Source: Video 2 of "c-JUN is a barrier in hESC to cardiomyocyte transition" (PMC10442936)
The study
The authors differentiate human embryonic stem cells (hESC) into cardiomyocytes in a dish and test what the transcription factor c-JUN does in this process, comparing wild-type cells with cells in which the c-JUN coding sequence was deleted by CRISPR/Cas9. Differentiation is a monolayer protocol that modulates WNT signalling with small molecules: CHIR99021 from day 0, IWP2 from day 3 to day 5, then insulin and vitamin C from day 7.

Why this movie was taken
It shows the live c-JUN knockout culture at day 15 of differentiation; a separate movie shows the wild-type culture at the same day. This is a single panel that looks like transmitted light (probably phase contrast; the paper does not say). No fluorescent marker is described, so the colours report no molecule. Which of the two knockout clones is shown, the frame interval, the duration and the scale are not stated, and no clock or scale bar is visible in the frames supplied.

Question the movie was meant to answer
How does the day-15 knockout culture behave over time, is there any movement, and if so where, how strong and with what timing?

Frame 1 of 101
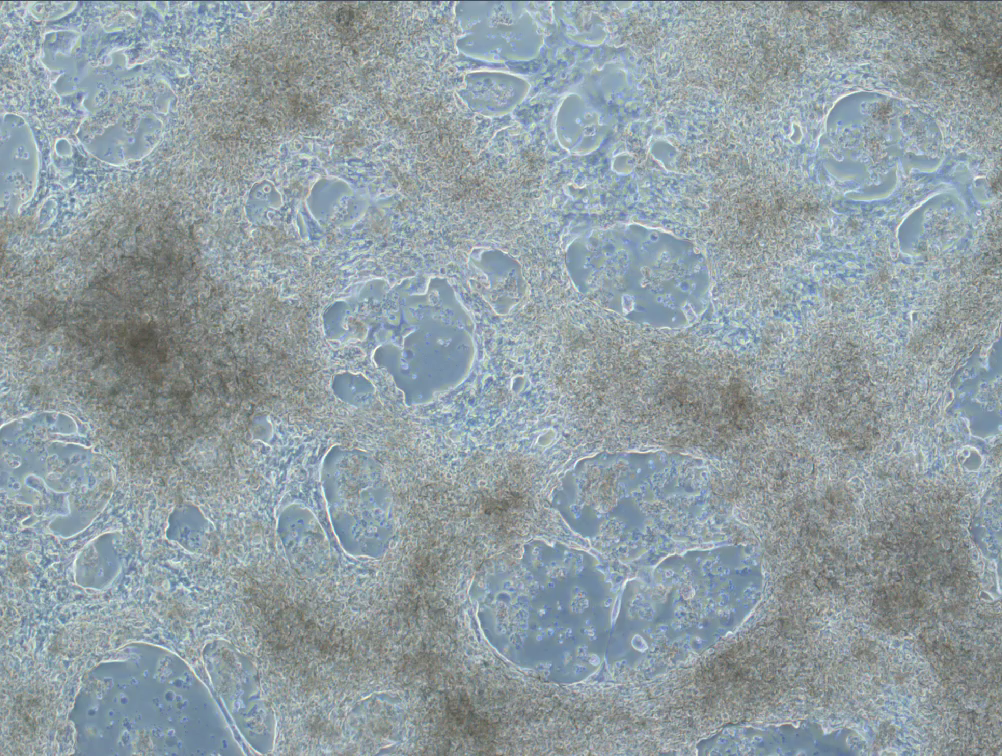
By day 15 these c-JUN knockout stem cells have built a connected, multilayered tissue after WNT signalling was raised with CHIR99021, to induce mesoderm, and then blocked with IWP2, to favour cardiac fate. Cells are piled into thick, light-blocking ridges and mounds joined by thinner sheet, where individual outlines are easier to see. The sheet surrounds many rounded gaps that look largely cell-free and hold small round bodies, probably dead or shed cells. Their smooth, curved rims and the taut strands crossing some of them suggest that the tissue is pulling on itself, although gaps left by cell loss, or fluid-filled blisters, could look similar.

In working cardiomyocytes, each spontaneous action potential lets calcium in through L-type channels and releases more from the sarcoplasmic reticulum; calcium binding to troponin then lets myosin pull on actin. Gap junctions spread the excitation, so coupled cells shorten together and tug passive neighbours and gap rims. c-JUN, an AP-1 transcription factor, could affect how many cells reach this state or how well they mature and couple. The movie tests the outcome as motion. This still cannot show beating, and morphology without a marker cannot tell cardiomyocytes from other cells in the ridges.

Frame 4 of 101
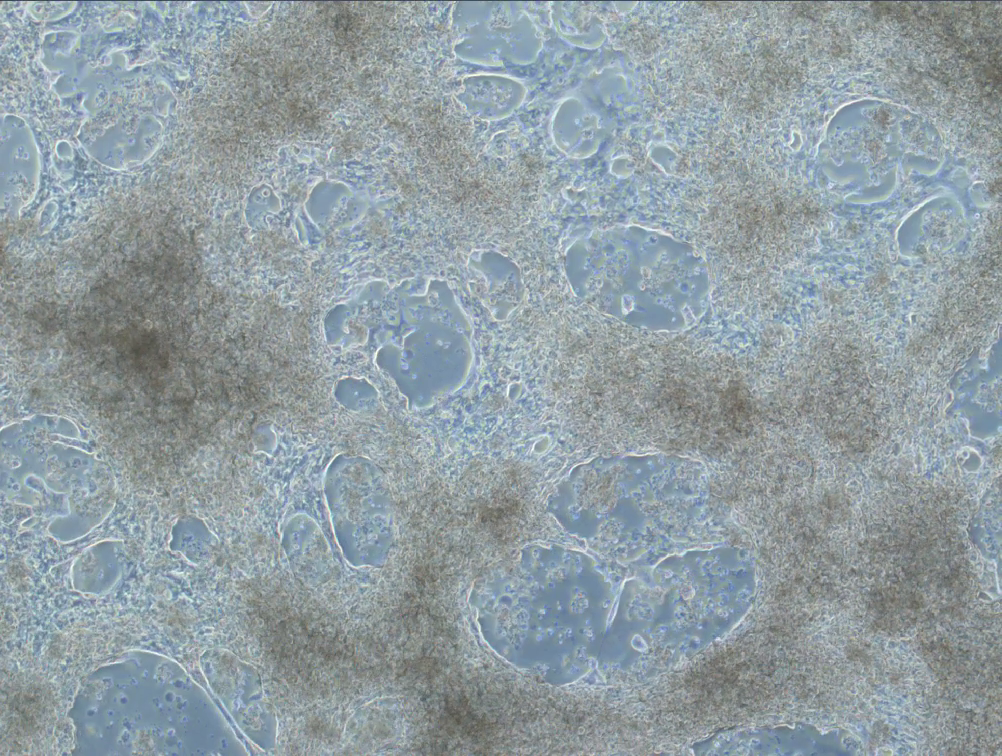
The knockout tissue begins to shift and deform, most likely the onset of a contraction that starts near the field's lower edge. It is nearly still through frame 2, moves by frame 3 and moves further by frame 4. The elongated gap and the small gaps beside it are carried away from the large dense mound. The mound's core follows only about half as far, so the sheet between them is stretched, while tissue around the large gaps farther below loses area. The three-part gap narrows slightly as its outer rim is drawn inward, and the large rounded gap in the upper field loses a little height. Small bodies inside the three-part gap stay put, which argues against stage drift and for tension generated within connected tissue.

The probable source is coupled cardiomyocytes shortening together and pulling on attached sheet and rims. The displaced rims may simply be passive; local loss of area is the better sign of where cells shorten. One shift without recoil is not yet a beat: slower non-muscle contractility or partial detachment could look similar. Return to the starting position, then repetition, would support beating despite the loss of c-JUN.

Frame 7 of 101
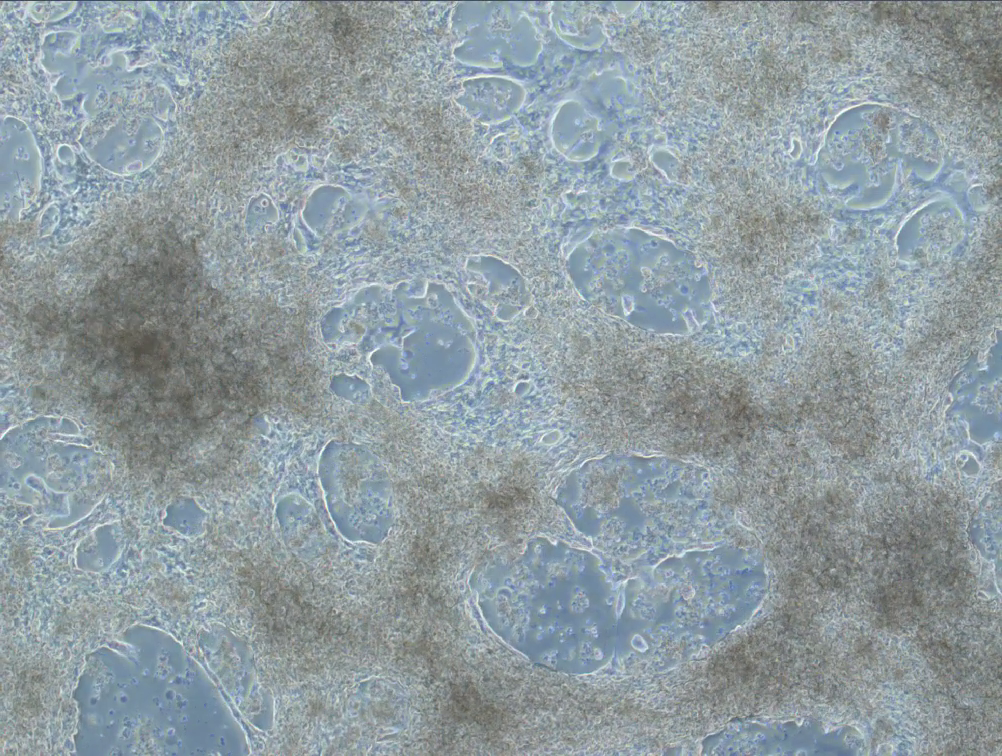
The knockout tissue is contracting, and the shortening moves through it. The lower sheet shortens first, then the sheet around the small gaps and the dense mound's lower flank. The small gaps and elongated gap, which were being carried away from the mound, turn around after frame 4 and travel toward it, while the mound's core and the tissue above it come the other way until about frame 6. The sheet between is therefore drawn together from both ends. The large three-part gap flattens yet widens, reversing its slight narrowing, as expected if the sheet is held at unequally stiff anchor points. Small bodies inside that gap barely move; they probably rest on the dish.

Motion is staggered: the far end of the elongated gap moves first and slows by frame 7, while the end nearer the mound is still moving. The gap is shortest at frames 5–6 and has begun to lengthen by frame 7 while tissue nearer the mound still shortens. Such a travelling order favours excitation spreading between coupled cells over a single pull felt late through compliant tissue, though motion alone cannot prove it. The mound darkens and coarsens, suggesting compaction, though a focus change could contribute. Full recoil has not appeared, so a beat remains probable rather than shown.

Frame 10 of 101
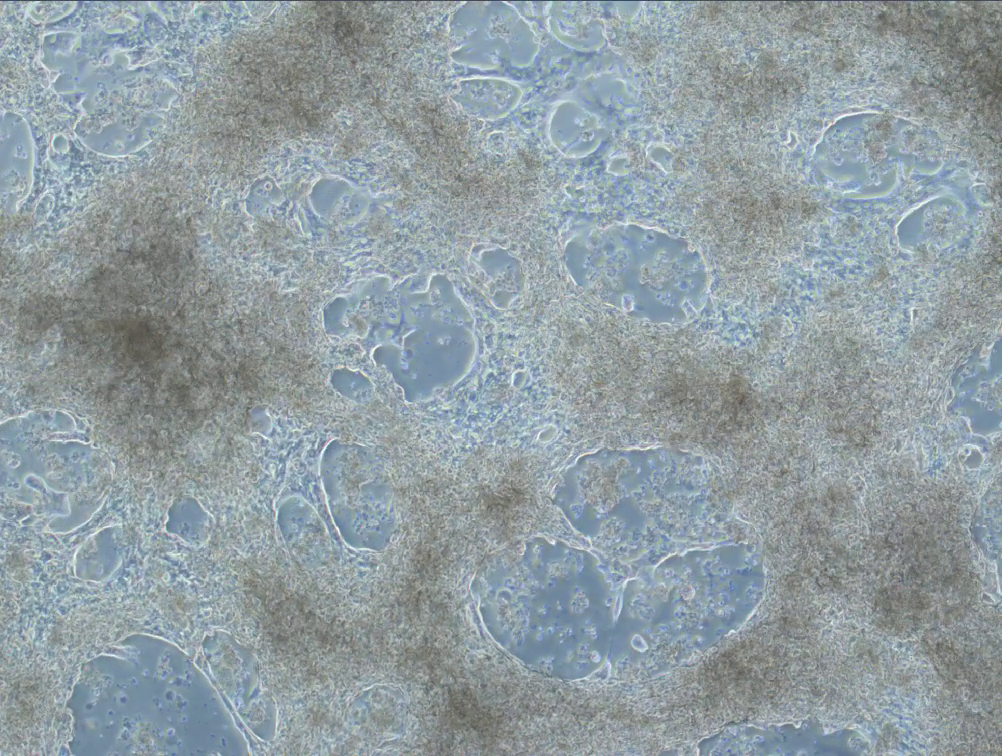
The contraction passes into the upper field while the lower tissue relaxes, the first evidence of a full shortening-and-release sequence. Shortening leaves the sheet below the dense mound after frames 7–8, crosses the mound and the middle of the field around frame 8, and is strongest in the upper ridges at frames 9–10. There the large rounded gap loses about a fifth of its height. The mound's core swings from below its resting place to above it between frames 7 and 9, and the sheet and small gaps below follow upward until frame 8, then start back.

Below the mound, the three-part gap grows taller and slightly narrower, and the elongated gap regains its length, mainly because its end nearer the mound is drawn away. The mound looks less dark again, fitting release of compaction. In cardiomyocytes, SERCA and the sodium–calcium exchanger lower cytosolic calcium, cross-bridges release, and titin and the stretched matrix restore length. This probably underlies the release, although no calcium is measured here.

Upper cells contracting later fit better than simple spring-back from stretch, because the tissue there loses area as the lower sheet regains it. A contraction–relaxation cycle is now likely, but a repeat is still needed to show beating.

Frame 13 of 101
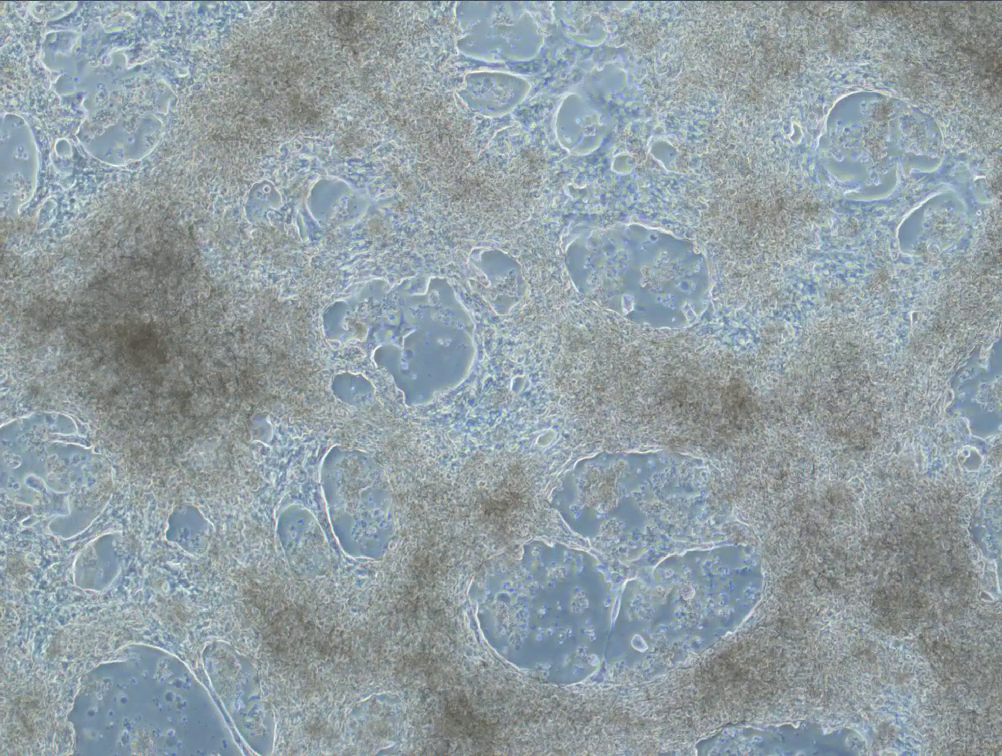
The knockout tissue finishes relaxing, with the upper field last. Around frames 10–11 shortening is confined to the upper ridges, and by frames 12–13 it has gone from the whole field. The large rounded gap springs from a flattened oval back to its taller, narrower outline, mostly by frame 12, and then almost stops. As that upper pull is released, the dense mound, the elongated gap and the small gaps below move down together to their starting places, while tissue above the mound moves the other way. The gaps in the upper middle become slightly taller. Small bodies inside the three-part gap stay nearly fixed, so connected tissue is moving rather than the stage.

Because the sheet between mound and gaps had already regained its length, its slow drift is probably passive, the unloading of a pull from above. The faster recovery in the upper field suits cross-bridge release followed by elastic recoil. Coupled cardiomyocytes whose excitation spreads with delay probably explain the order, and the return to the frame-1 shape argues against detachment or creep. A second cycle is still needed to establish rhythmic beating.

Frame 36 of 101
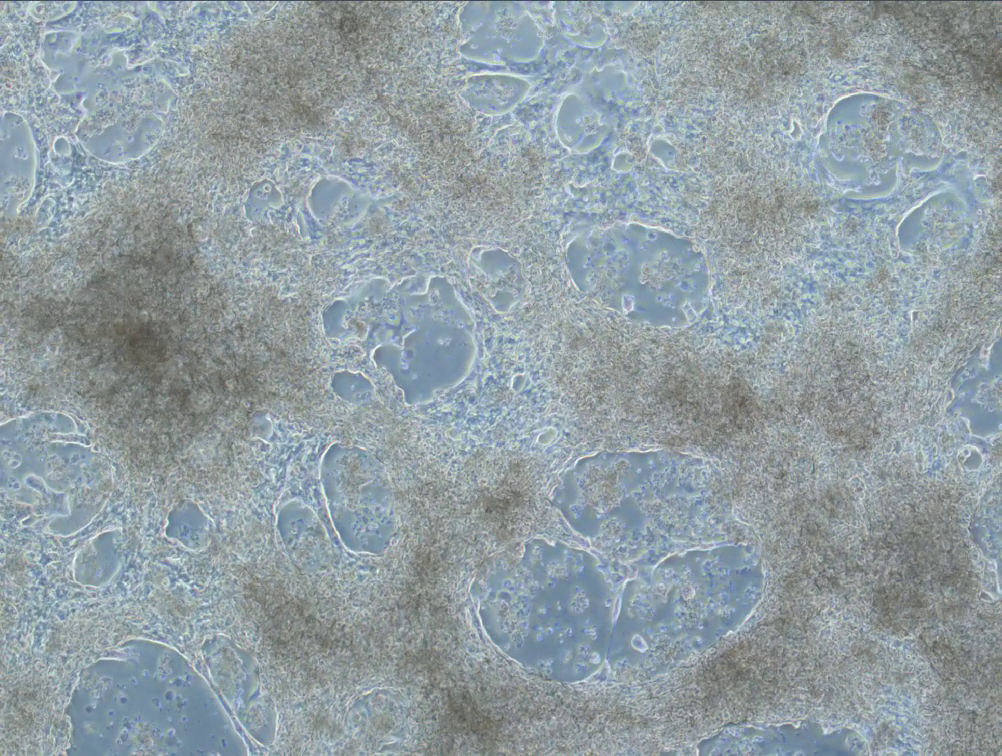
The knockout tissue contracts and relaxes twice more, so beating without c-JUN is now well supported. One beat runs through about frames 15–23 and another through 27–35, each followed by two or three frames with little shortening. The lower sheet and the dense mound's lower flank shorten near frames 18 and 29, against frame 6 in the first beat, giving a cycle close to 12 frames.

Both beats repeat the earlier order. In the later one, the small gaps below the mound are carried away from it until frame 28, then swing toward it through frames 29–31 as the mound coarsens and darkens. The mound's core swings upward at frames 30–32, and the large rounded gap in the upper field flattens afterwards, around frames 32–34. Shortening therefore sweeps across the field in about half a cycle. One region stretches the next before that region contracts in its turn. Delayed excitation spreading among coupled cardiomyocytes is the likely cause.

Rims end within a few pixels of their frame-13 positions, and the mound returns to the same darkness and texture. The deformation is therefore largely elastic, and progressive detachment is unlikely.

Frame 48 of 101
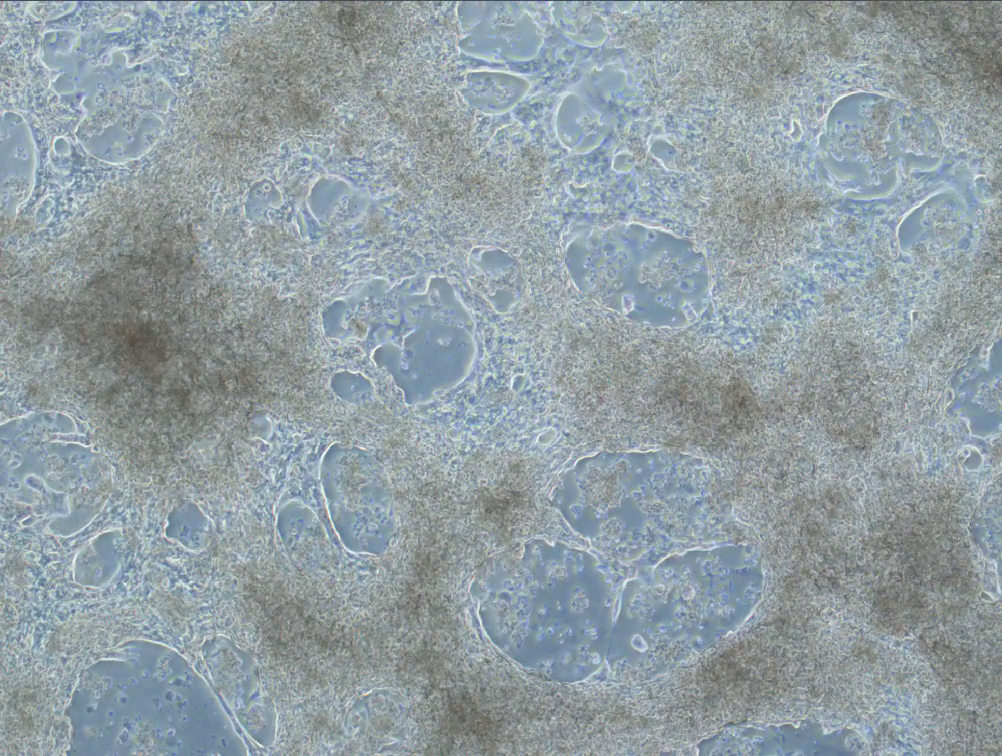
The knockout tissue beats again with the same internal order and settles back to almost the same shape, so the loss of c-JUN has not abolished a repeatable contraction in this culture. After quiet around frames 36–38, the small gaps below the dense mound are displaced away from it through frame 40, then swing toward it between frames 40 and 41 as the mound coarsens. The mound's core swings up at frames 42–43. The large rounded gap in the upper field flattens most near frames 44–45 and recovers by frame 48.

Outward turning points at frames 28 and 40 again give about 12 frames per cycle, although the rate in seconds is unknown. A repeated sequence favours a stable pacemaker region and conduction route. The upper field loses area only after the lower sheet has begun to recover, which favours late contraction there over a shared pull; motion alone still cannot separate electrical from mechanical delay with certainty.

Rims and strands return without visible tearing. The mound darkens during each pull and returns to the same darkness, as expected if its compaction is a phase of the cycle rather than an accumulating failure to relax.

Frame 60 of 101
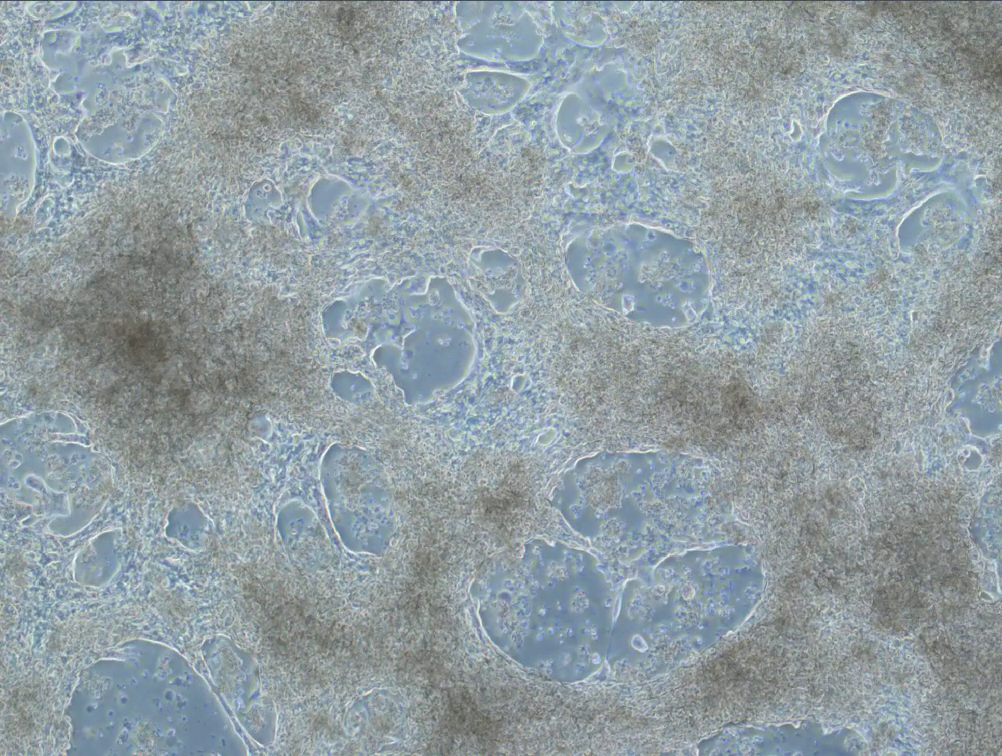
The knockout tissue completes another contraction and returns almost exactly to its frame-48 shape, so neither the pattern nor the attachments have visibly changed. Outward turning points near frames 28, 40 and 51 suggest a steady cycle of 11–12 frames, although the unknown frame interval prevents a rate and sampling could miss faster events.

This cycle clarifies the order of pulling. By frame 52 the mound's core is drawn toward the tissue below it, while the small gaps are already coming up and the three-part gap flattens. The core then swings back past its resting place by about frames 55–56, as shortening moves into the upper field and the far rounded gap becomes most flattened around frames 55–57. All recover by frame 60. Heavily damped tissue should creep back to rest, so this overshoot, together with area loss in the upper field while the lower sheet regains length, favours later active contraction there over simple recoil.

Probably, coupled cardiomyocytes fire in the same sequence each beat, as one wave of activation crossing the tissue. Mechanical delay remains possible, and motion alone cannot show whether strength or rate is normal without the wild-type culture.

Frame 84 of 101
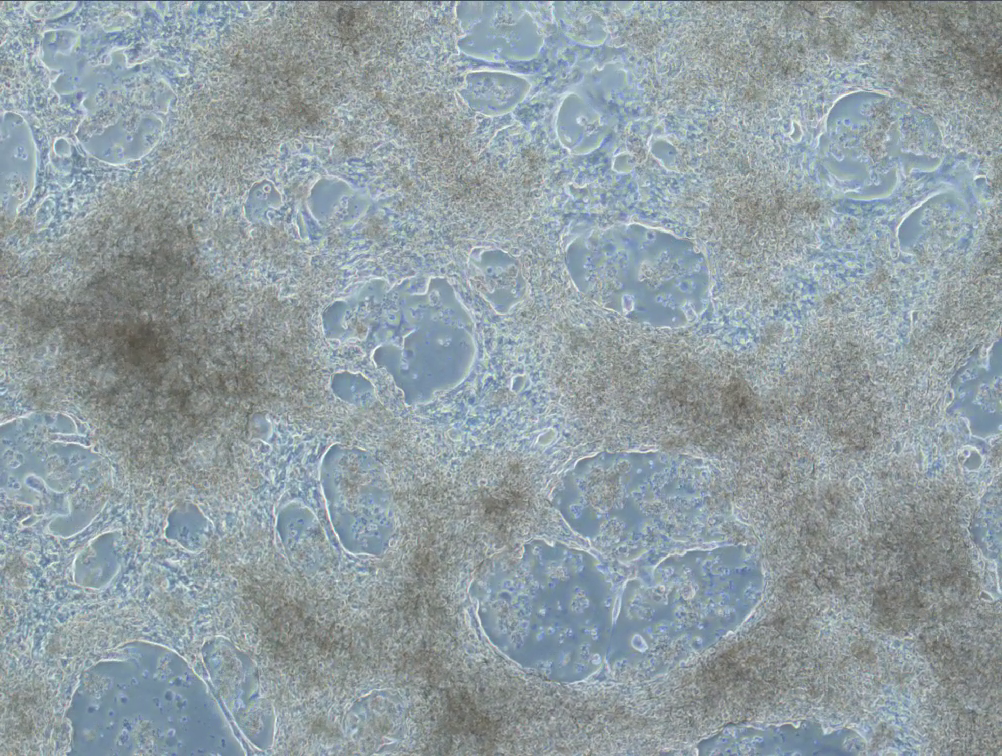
The knockout tissue beats twice more and returns almost exactly to its frame-60 shape, with no visible fatigue, tearing or change of pattern. The small gaps below the dense mound reach their outward limit near frames 63 and 75, and the sheet beside them shortens near frames 65 and 77, keeping the 12-frame rhythm.

The second beat helps locate the force. At frames 76–77 the mound's core is still moving down while the small gaps are already moving up toward it. The tissue between them therefore shortens from both ends as the mound darkens and coarsens, which favours active contraction of its lower flank over passive towing. The core then swings upward at frames 78–80 as shortening passes into the upper field, where the large rounded gap flattens most around frames 80–82, and both recover by frames 83–84. The beat before it runs in the same order.

Such constancy suggests a stable pacemaker and activation sequence, probably with calcium stores refilling between beats. Sustained beating without c-JUN is now well supported in this field; normal rate, force or cardiomyocyte yield is not.

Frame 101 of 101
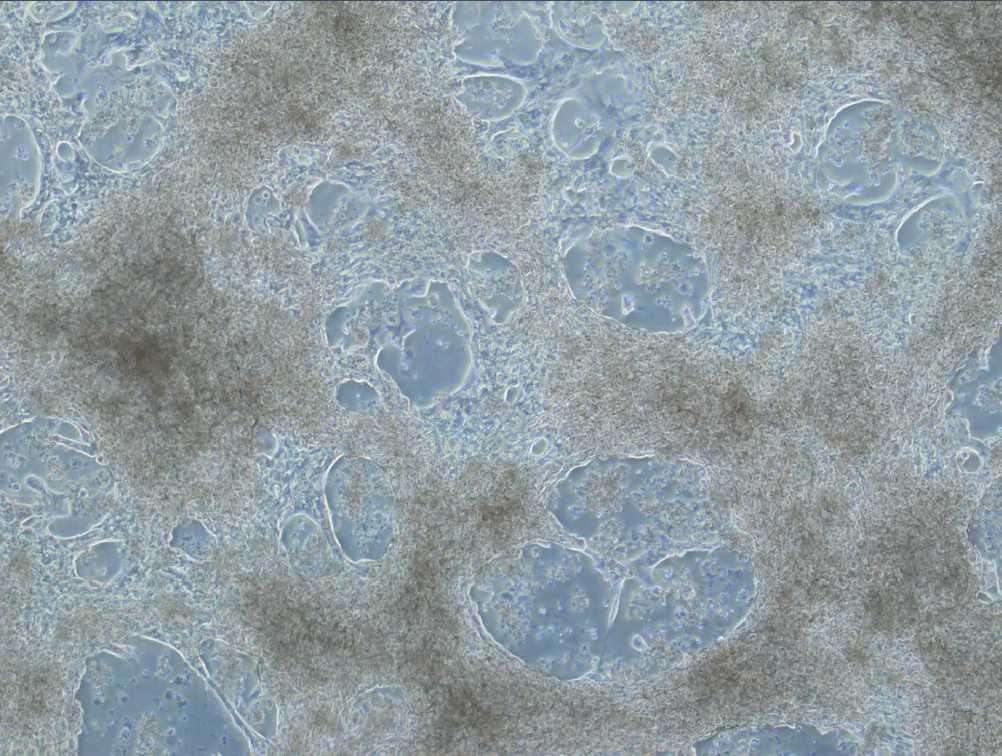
The knockout tissue finishes one beat and is caught at the start of the next, so its changed shape reflects phase rather than failed recovery. The small gaps below the dense mound are flattened at frame 89 and again at frame 101, extending the roughly 12-frame rhythm to the end of the movie.

The early pull is now clearer. Between frames 99 and 101, the mound's core and the small gaps move down while the rim of the large gap below moves up, so the sheet between them shortens from both sides. Cardiomyocytes in or beside this sheet, or just outside the field, probably fire first. In the beat before, the mound darkened and its core swung up at frames 91–92, and shortening then reached the upper field at frames 92–94. The sequence has not changed.

Each patch of tissue shortens only briefly, for about two or three frames, but the mound and small gaps drift back over frames 93–97. That drift probably includes passive release of the pull from the upper field, besides calcium removal and viscous recoil, so it need not mean slow relaxation of each cell. Comparing rate or strength still needs the wild-type movie and a time scale.

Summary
By day 15 the c-JUN knockout cells form a ridged sheet with mounds and rounded gaps, and it beats as a connected tissue. Eight complete beats occur: the sheet at the dense mound's lower flank shortens near frames 6, 18, 29, 41, 53, 65, 77 and 90, and a ninth is starting at frame 101.

Each beat is a wave of shortening. It appears in the lower sheet, crosses the small gaps and the mound's lower flank, passes through the mound and the middle of the field, and ends in the upper ridges about six frames later, where the large rounded gap loses about a fifth of its height. Each patch shortens for only two or three frames. Tissue just ahead is stretched first, so the mound's core and small gaps move down before swinging up. The lower tissue then drifts back as the upper field releases it, and for about three frames per cycle almost nothing is shortened.

Coupled cardiomyocytes probably drive this, through calcium-triggered actin–myosin shortening spread by gap junctions, with passive tissue and rims carried along. Calcium and voltage were not measured.

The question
The movie clearly shows that the knockout culture moves, where and in what order. Motion is rhythmic, about 12 frames per beat (11–13), with the same path each time and no visible weakening or tearing: peak local area loss averages about 8% in every beat. Displacement is largest in the sheet around and below the mound and, later, in the far upper field; the rim near the far side edge moves about a third as much. Frames 1, 7, 10, 36, 60 and 101 show the shape changes.

The answer on strength and rate is partial, because there is no scale or clock and displacement is not force. Loss of c-JUN did not abolish beating here. The wild-type day-15 movie also beats, about every 7–8 frames, with displacements of only a few pixels where the knockout's typical range is about 19. If frame interval and magnification match, which is not stated, this knockout field beats more slowly and moves much more; one field of each cannot establish an effect of c-JUN.

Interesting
1. Shortening sweeps across the field in about half a cycle, the same way each beat. This could be slow electrical spread through patchy coupling around the gaps, or late contraction of regions excited almost together. In other human stem-cell cardiomyocyte sheets, contraction order did not always follow electrical order, and paced conduction reached about 0.2 m/s (PMC7511828). The travelling sequence is certain; its electrical cause is moderately likely. Voltage imaging with motion tracking, or pacing from the opposite side, would separate them.

2. Displacement returns slowly although each patch shortens briefly. Passive unloading of the later pull is probable; slow calcium removal could add to it, since stem-cell-derived cardiomyocytes express little SERCA (PMC4055054). The asymmetry is clear, its cause uncertain. Simultaneous calcium and motion recording, or cutting the sheet between the lower and upper regions, would test it.

3. Rounded gaps deform with the sheet while the small bodies inside the three-part gap hardly move. The gaps may be cell-free areas opened by tension or cell loss, which might soften or redirect contraction. I am fairly sure those bodies are uncoupled from the sheet, but unsure of the gaps' origin. The wild-type field has fewer large gaps, but one field cannot say whether genotype matters. Earlier time-lapse, viability and matrix staining, and gap counts in both genotypes would help.

